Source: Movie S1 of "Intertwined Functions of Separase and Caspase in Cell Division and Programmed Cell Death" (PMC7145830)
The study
The authors work with C. elegans and ask whether two related cysteine proteases, the separase SEP-1 (known for chromosome separation) and the caspase CED-3 (known for programmed cell death), have any overlapping roles. They compare single and double mutants.

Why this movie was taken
It films the ced-3(n717) single mutant, one of three strains (with a sep-1 temperature-sensitive mutant and the sep-1; ced-3 double mutant) imaged on the same slide so that all had identical conditions. A live gravid adult, immobilised with levamisole in meiosis medium on an agarose pad, is filmed with its embryos still inside (in utero). Green is GFP-tagged histone H2B (transgene ruIs32, pie-1 promoter), which marks chromosomes. Single panel, widefield fluorescence. The methods give one image per minute; there are 121 frames. Stage temperature was about 19.5 °C according to the text, though the caption for this movie does not repeat it. No clock or scale bar is visible in the frames supplied.

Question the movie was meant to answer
How do chromosomes and embryos behave during meiotic and early embryonic divisions inside a mother lacking normal ced-3 function?

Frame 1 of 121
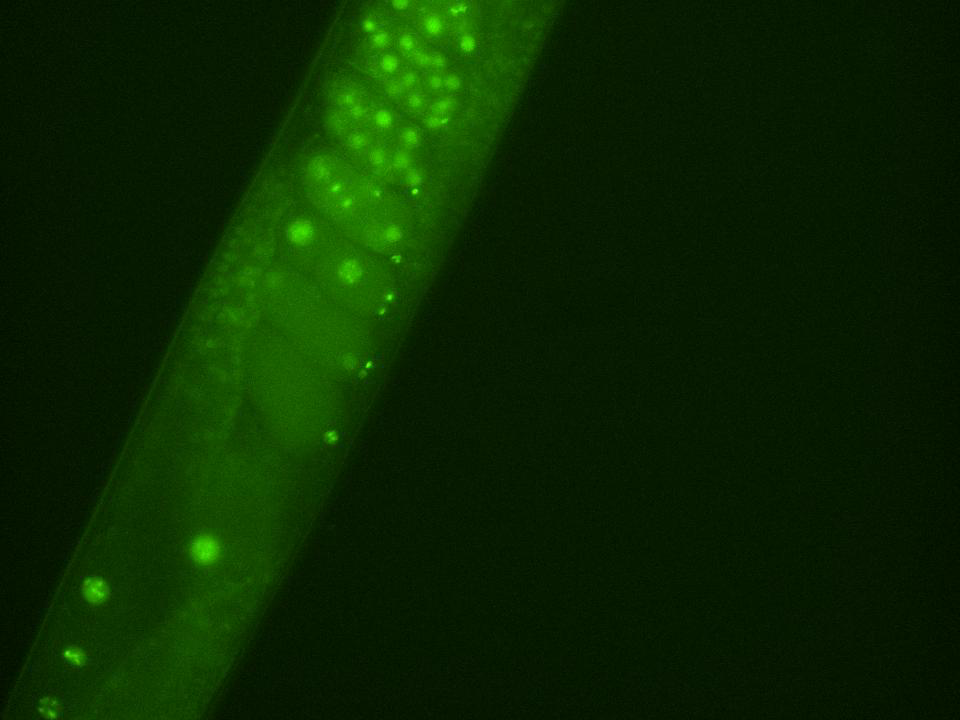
The proximal gonad and uterus of this hermaphrodite work as an assembly line. Oocytes normally wait in diakinesis with six paired bivalents, mature, are fertilised in the spermatheca, and finish both meiotic divisions in the uterus, shedding two polar bodies before the pronuclei meet and mitosis begins. In wild type, separase releases chromosomes by cutting cohesin and also supports the cortical granule exocytosis that builds the eggshell. CED-3 executes apoptosis, so this single mutant asks whether its loss alone disturbs these early divisions.

At the start every stage is present. H2B marks oocyte nuclei in a file in the gonad, several holding separate condensed chromosome clumps; the large nucleus nearest the uterus is probably that of the next oocyte to ovulate. The youngest embryo carries one compact chromosome cluster at its cortex, consistent with meiosis. Its older neighbour has probably completed meiosis: bright polar-body chromatin lies beside a faint maternal pronucleus, with a likely sperm pronucleus at the opposite end. The next has two large nuclei, either approaching pronuclei or a two-cell stage, and beyond it an embryo of about four cells contains a close chromatin pair suggesting anaphase. Older embryos hold many nuclei, so divisions had been proceeding before filming.

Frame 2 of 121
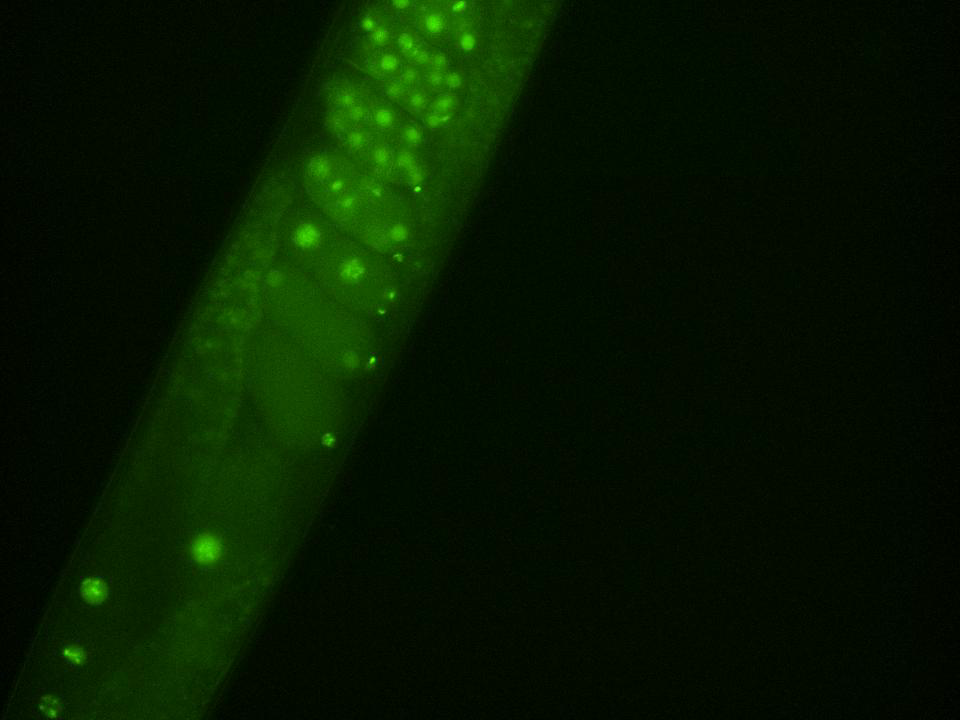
Only small steps are visible in this minute, the clearest in the embryo with two large nuclei. The nucleus nearer the polar bodies now holds coarser, more distinct chromatin clumps, as expected when chromosomes condense in prophase; the other nucleus remains smoother. Polar bodies normally mark the anterior, and in wild-type two-cell embryos AB enters mitosis a couple of minutes before P1, so these are probably AB and P1 rather than pronuclei, though a slight focus shift could exaggerate the difference.

In the next younger embryo, both presumed pronuclei remain faint and round at opposite ends, the sperm-derived one now easier to see, fitting decondensed chromatin before pronuclear migration. The meiotic embryo keeps its compact cortical cluster without separating it. In the roughly four-cell embryo, the close chromatin pair has not moved farther apart, so rapid anaphase looks less likely; late anaphase or telophase remains possible. The oocyte nuclei have not visibly changed.

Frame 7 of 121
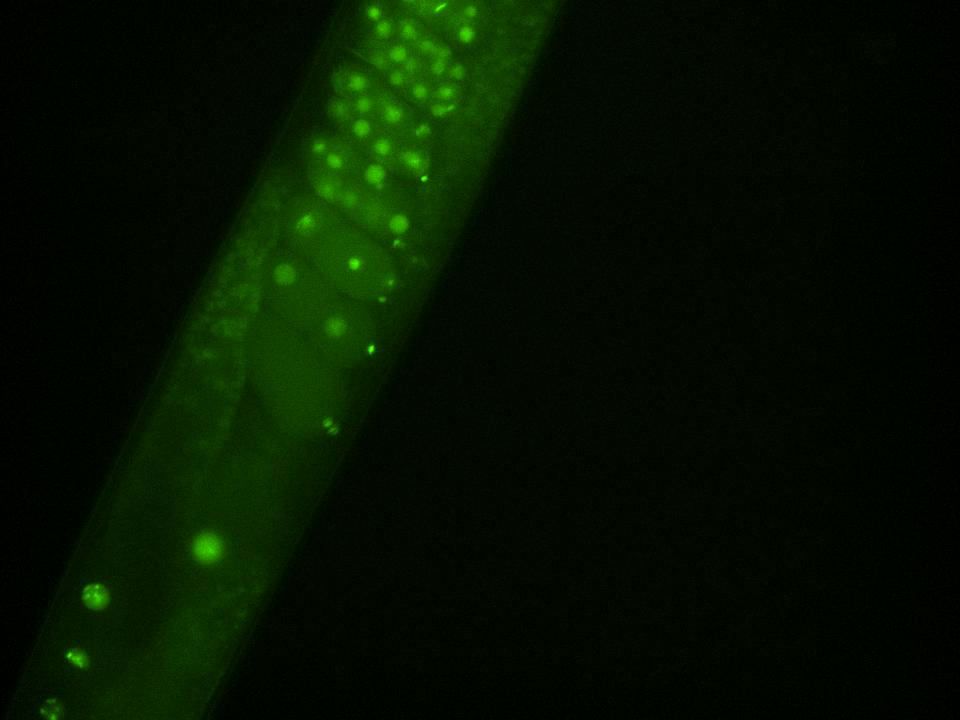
The AB cell of the two-cell embryo goes through mitosis in these five minutes. Its chromosomes resolve into clumps, gather into a narrow plate, then become one compact spot. That spot is probably one anaphase or telophase set with its sister out of focus, though a tilted plate could look similar. P1 condenses only at the end, supporting the AB/P1 identification and their normal asynchrony.

In the one-cell embryo, both pronuclei enlarge and brighten, probably by importing maternal H2B as chromatin decondenses and replicates. They also converge, the maternal one leaving the polar bodies, so migration has begun; it is normally driven by dynein along sperm-aster microtubules.

The meiotic embryo's cluster has split into two sets at the cortex, probably anaphase I because no earlier polar body is evident. This separase-dependent step therefore appears to proceed without normal CED-3. In the former four-cell embryo, condensed pairs have given way to more rounded nuclei, supporting late anaphase or telophase earlier. Oocytes remain arrested.

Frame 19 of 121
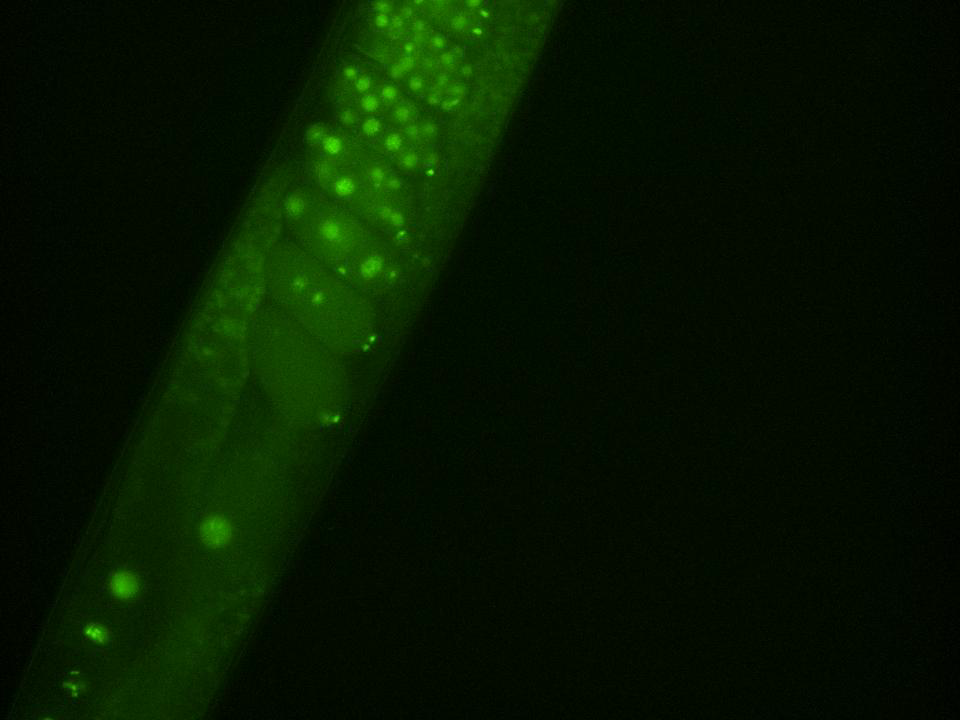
The one-cell embryo goes from pronuclear meeting to chromosome separation in these twelve minutes. The pronuclei meet in the half away from the polar bodies, then move together toward the centre as their chromatin condenses. The chromosomes form a narrow plate across the long axis, then separate into two sets along it. Centration and spindle alignment are probably microtubule- and dynein-driven, while separase cleavage of cohesin normally permits the split. These steps appear to work without normal CED-3.

P1 shows paired anaphase chromosomes shortly after AB, and both cells' daughter nuclei re-form, making a four-cell embryo. One of its two anterior polar bodies disappears from the edge as AB divides, and a compact dot appears beside an AB daughter by frame 12, probably the same body shifted toward the new furrow. In the next older embryo, two cells near the polar-body side split by frame 15 while two larger nuclei wait. Its central pair had already separated by frame 1, so these are probably AB granddaughters dividing ahead of the EMS daughters, MS and E.

In the meiotic embryo, one set stays compact outermost, probably as the first polar body; the inner set stays cortical and forms no large pronucleus, fitting meiosis II awaiting its anaphase. Oocytes edge toward the spermatheca, but the leading nucleus stays round and ovulation has not occurred.

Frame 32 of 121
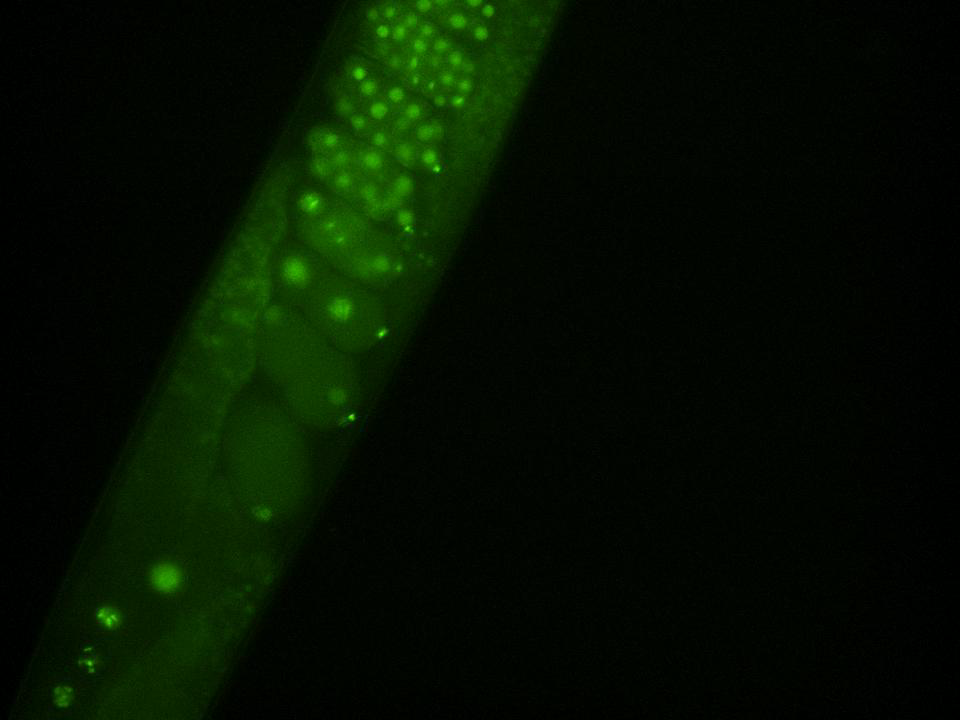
The leading oocyte matures and is ovulated, restarting the assembly line. Over three to four minutes its nucleus loses about half its signal as H2B disperses, indicating envelope breakdown, and discrete chromosomes remain by frame 23. The cell rounds, then by frame 29 is a smooth oval with a sharp outline, most likely enclosed in the spermatheca and not yet in the uterus. Its chromosomes lie at its trailing cortex, where the meiosis I spindle probably assembles. Fertilisation is inferred; no sperm is visible. The next oocyte takes its place with an intact nucleus.

The meiotic embryo has evidently finished meiosis II: beside its polar bodies a faint maternal pronucleus appears, then a presumed sperm pronucleus at the opposite end. Anaphase II itself is not clearly resolved.

The one-cell embryo completes its division. Daughter nuclei re-form, and AB chromatin coarsens before P1, entering the next prophase. In the four-cell embryo, an AB daughter splits at frame 26 and probable EMS about five minutes later, while P2 is condensing. The compact dot beside the AB daughter neither splits nor joins its chromosomes. Meiotic exit and normal lineage asynchrony therefore persist without normal CED-3.

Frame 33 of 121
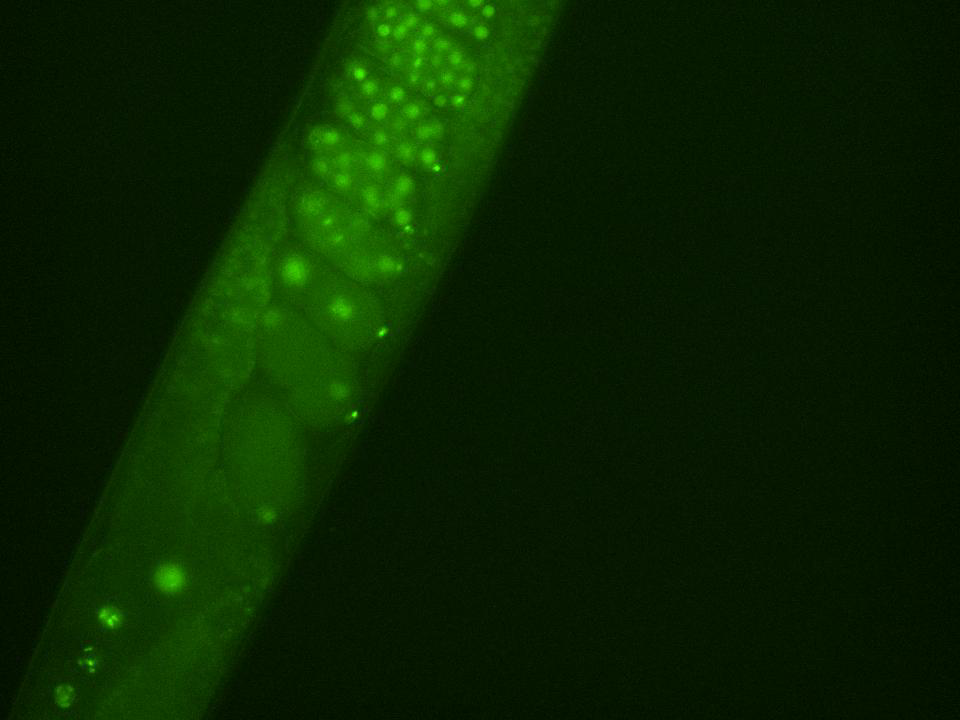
P2 is the clearest change in this minute: its chromosomes were distinct bright clumps, and the signal is now broader and dimmer with only faint grains left. The likeliest reading is that P2 is entering mitosis, with its envelope breaking down and free H2B dispersing. The display is brighter everywhere in this frame, even outside the animal, but neighbouring nuclei and the EMS sets keep their sharpness, so a general loss of focus is unlikely to explain it. No metaphase plate is visible yet.

In the same embryo, the two chromosome sets of probable EMS remain compact and perhaps slightly farther apart, consistent with late anaphase. P2 thus still lags EMS. AB loses some of its coarse texture, but its nucleus stays discrete and does not look metaphase-like.

The newly ovulated embryo keeps one chromosome cluster at its cortex, unseparated and still fairly diffuse, consistent with meiosis I before anaphase. In its older neighbour, both pronuclei remain at opposite ends, so migration is not yet evident. The next oocyte's nucleus stays intact.

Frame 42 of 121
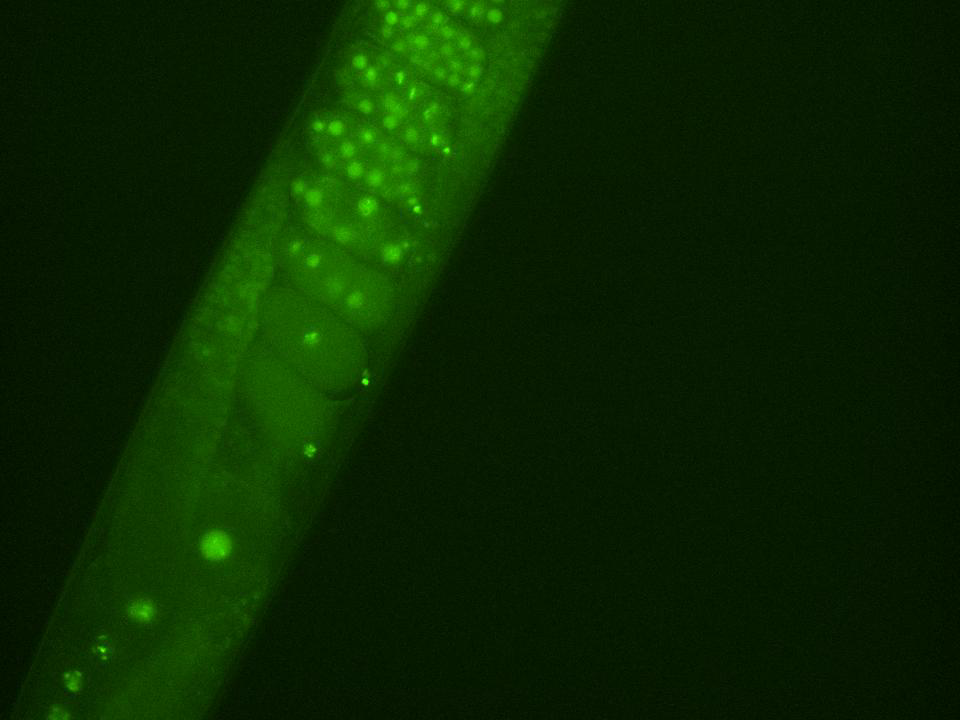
The newly ovulated embryo is squeezed out of the presumed spermatheca into the uterus between frames 35 and 36, leaving a dark gap behind it. It had sat there for about six to seven minutes; in other work wild-type oocytes stay enclosed for 3–5 minutes [PMC7340503]. Its cortical cluster then resolves into distinct clumps, suggesting meiosis I chromosomes before anaphase.

The one-cell embryo moves from pronuclear migration to mitotic entry. Its maternal pronucleus stays near the polar bodies while both nuclei enlarge, then crosses most of the cell within about a minute, consistent with sperm asters capturing and pulling it through dynein. The joined pronuclei shift centrally, their chromosomes condense, and they gather into one compact mass, not yet separating.

In the next older embryo, AB forms a plate and splits into parallel sets one minute later. P1 follows about two to three minutes behind, giving four nuclei. Beyond it, P2's chromatin tightens to a compact spot by frames 36–37 and then rounds into a small nucleus, supporting the earlier reading of mitotic entry, although its sister is not clearly resolved. A still older embryo has several nuclei condensing together, probably lineage relatives. The next oocyte advances, but its round nucleus shows that maturation has not begun. Again, no step visibly stalls without normal CED-3.

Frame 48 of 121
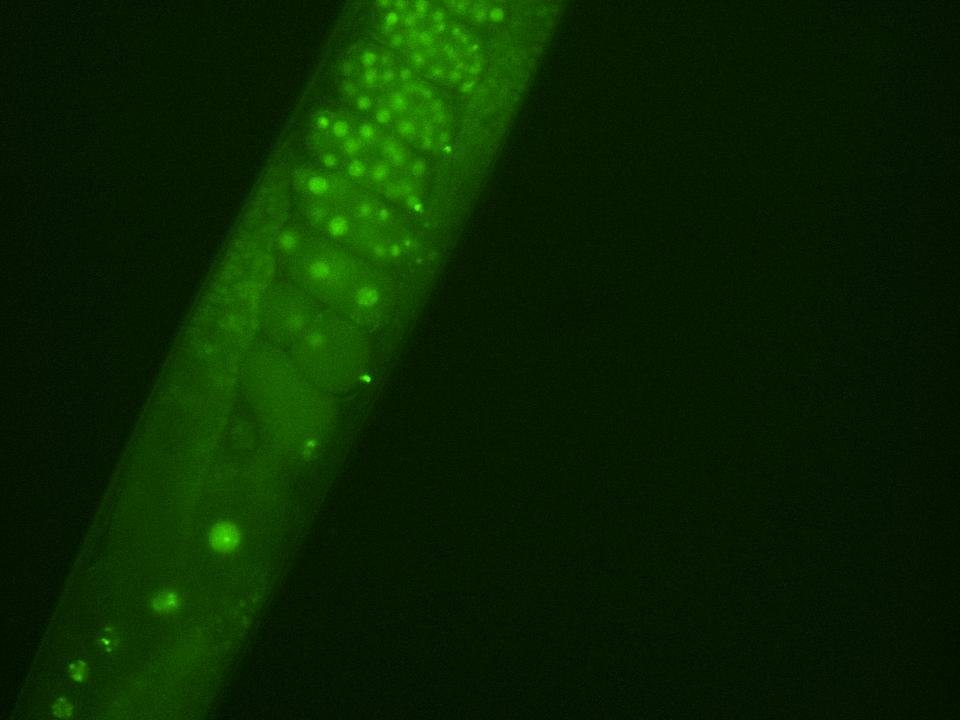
Two separase-dependent steps run side by side without visible delay from loss of normal CED-3. In the newly ovulated embryo, meiosis I chromosomes tighten into a compact cortical cluster, then resolve into two sets at frame 46 and remain separated through 48. This is most likely anaphase I, when separase normally cuts cohesin along bivalent arms. It comes about ten minutes after the embryo left the spermatheca; polar-body extrusion is not yet evident.

The one-cell embryo forms a metaphase plate, divides it within about two minutes and then furrows, giving a larger AB beside the polar bodies and a smaller P1. Its chromosome sets become broader and fainter, consistent with decondensation as nuclei re-form.

In the next older embryo, daughter nuclei enlarge, though only three are now clear, probably because one left focus. Beyond it, two cells on the polar-body side give close, small pairs at frame 46 while two large nuclei remain. EMS and P2 there have already divided, so these are probably AB granddaughters, dividing before the EMS daughters, MS and E. The leading oocyte retains an intact nucleus and has not matured.

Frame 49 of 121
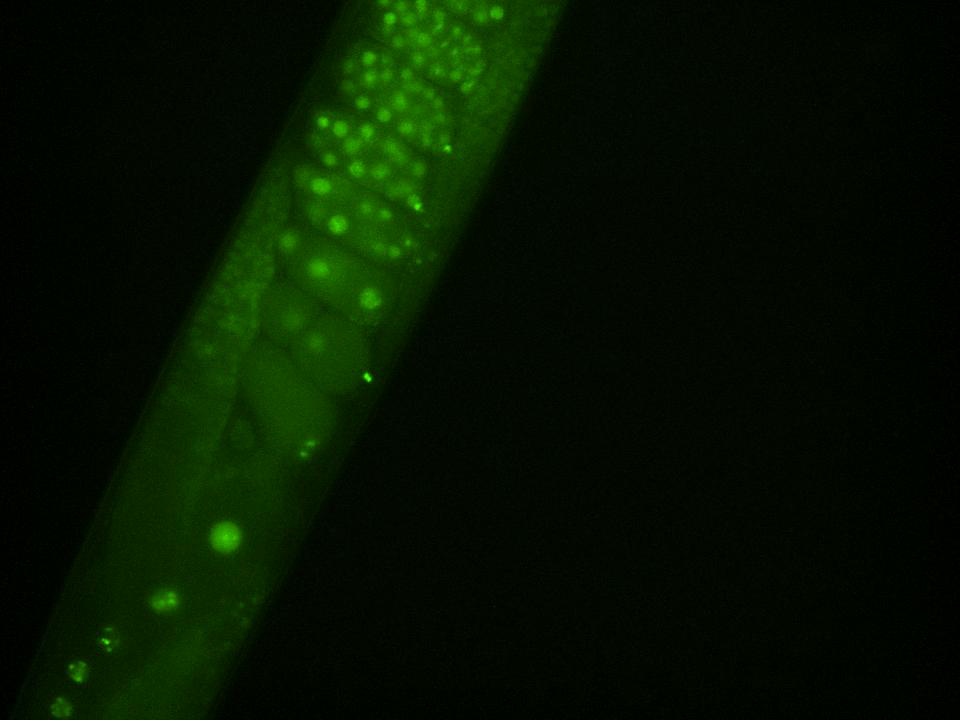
Anaphase I continues in the newly ovulated embryo. Its two cortical chromosome sets now lie farther apart with a clearer gap, which strengthens the reading of true homolog separation over a loose group of unsegregated chromosomes. The spindle is probably elongating after separase has cut arm cohesin. One set should become the first polar body, but no extrusion is visible yet. Without normal CED-3, the sets still part cleanly at this resolution.

In the two-cell embryo, AB and P1 are separated by a clear boundary, and both nuclei remain faint and diffuse, consistent with decondensed chromatin in early interphase. In the probable four-cell embryo, the nucleus nearest the polar bodies, likely an AB daughter, looks slightly larger and grainier. That could be early condensation before the next mitosis, though the change is small enough to reflect focus. The older embryos show no clear new division, and the leading oocyte's nucleus is still intact, so maturation has not begun.

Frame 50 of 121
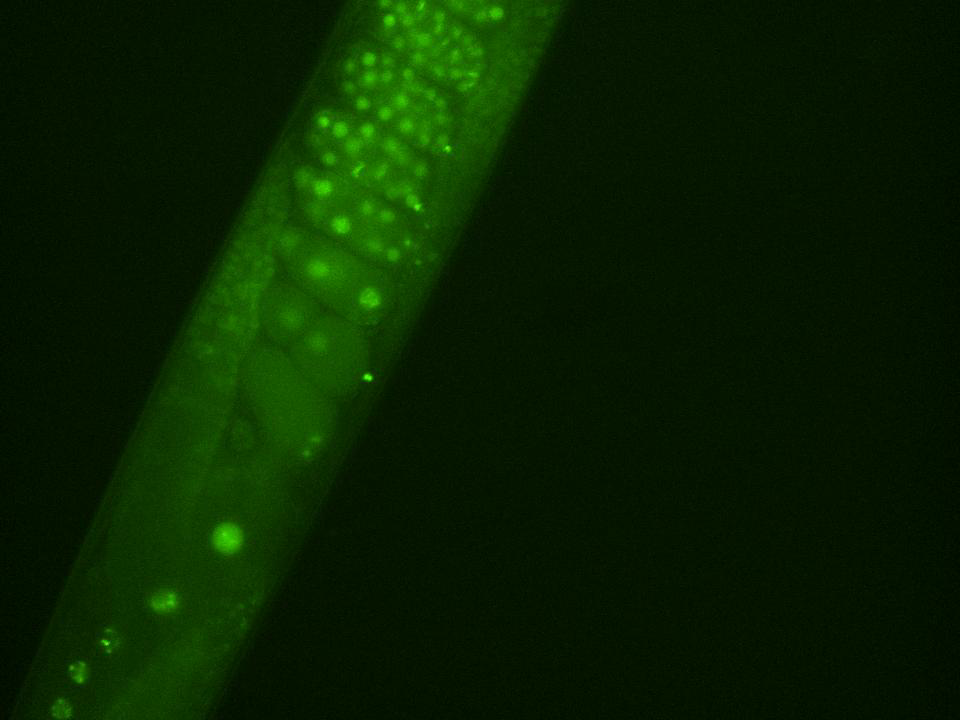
An older embryo, beyond the one with recently divided AB descendants, takes a cell from prophase into a mitotic plate within this minute. One of its nuclei was round and grainy, and its chromatin is now a narrow, bright, slightly bent bar, consistent with envelope breakdown and chromosome alignment at metaphase. A neighbour's chromatin also looks more elongated, perhaps a lineage relative dividing nearly in step. In the oldest embryo, several nuclei become bar-like too, suggesting a group of mitoses, though cells overlap there.

The meiosis I sets move apart again, widening their spacing by about a third in this minute, as expected while the anaphase I spindle elongates. They are fainter and blurred, so focus drift may add to their dimming; no polar body is resolved. In the probable four-cell embryo, the AB daughter stays grainy, which modestly supports early condensation, while the nucleus at the far end fades, probably out of focus. AB and P1 of the two-cell embryo remain diffuse, and the leading oocyte's nucleus is intact.

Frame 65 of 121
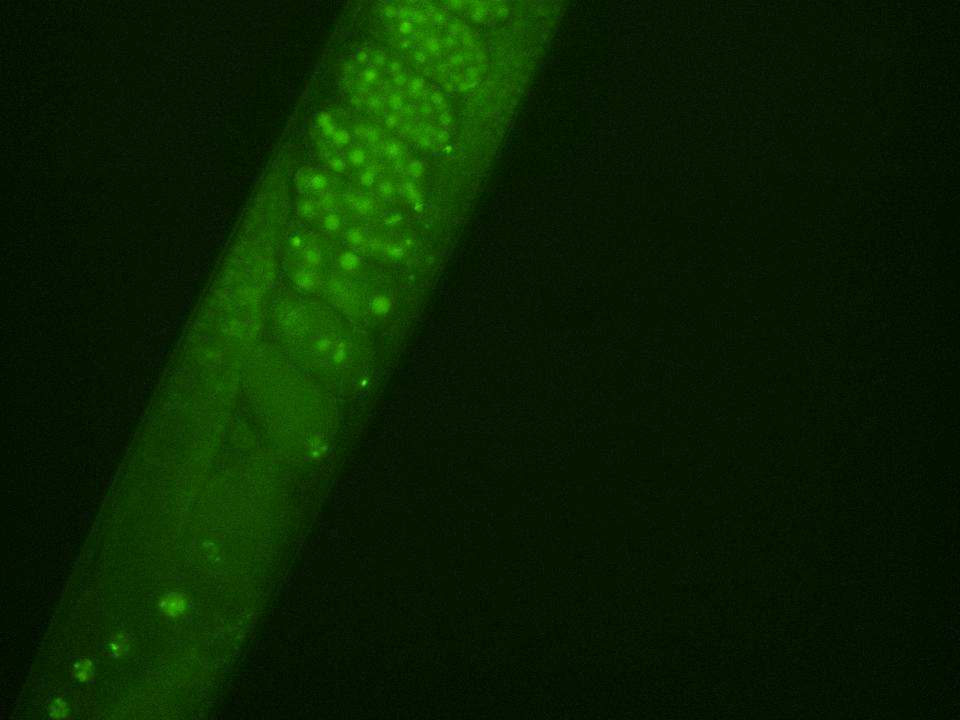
The leading oocyte matures, starting another round of the assembly line. After staying intact for several minutes, its large nucleus disperses its H2B around frames 58–60, exposing discrete chromosomes as the envelope breaks down. The oocyte has not yet entered the spermatheca, and the next one keeps its nucleus.

The meiotic embryo probably passes anaphase II. Its inner chromatin, lying beside the compact first polar body, resolves into two bodies at frames 61–62, about 15 minutes after anaphase I, making three in all. The innermost then turns broader and dimmer, as a decondensing maternal set would.

In the two-cell embryo, AB and P1 nuclei enlarge and brighten, probably importing H2B during replication, then condense. AB's chromosomes part at about frame 63, while P1 reaches only probable prometaphase. One of the two anterior polar bodies vanishes from the edge in that same minute. In the four-cell embryo, the AB daughter separates at frame 54, probable EMS follows about five minutes later, and probable P2 ends as a compact, condensed spot. The two large nuclei in the next older embryo also divide in succession, about 22–25 minutes after EMS, which fits MS and E. No arrest appears without normal CED-3.

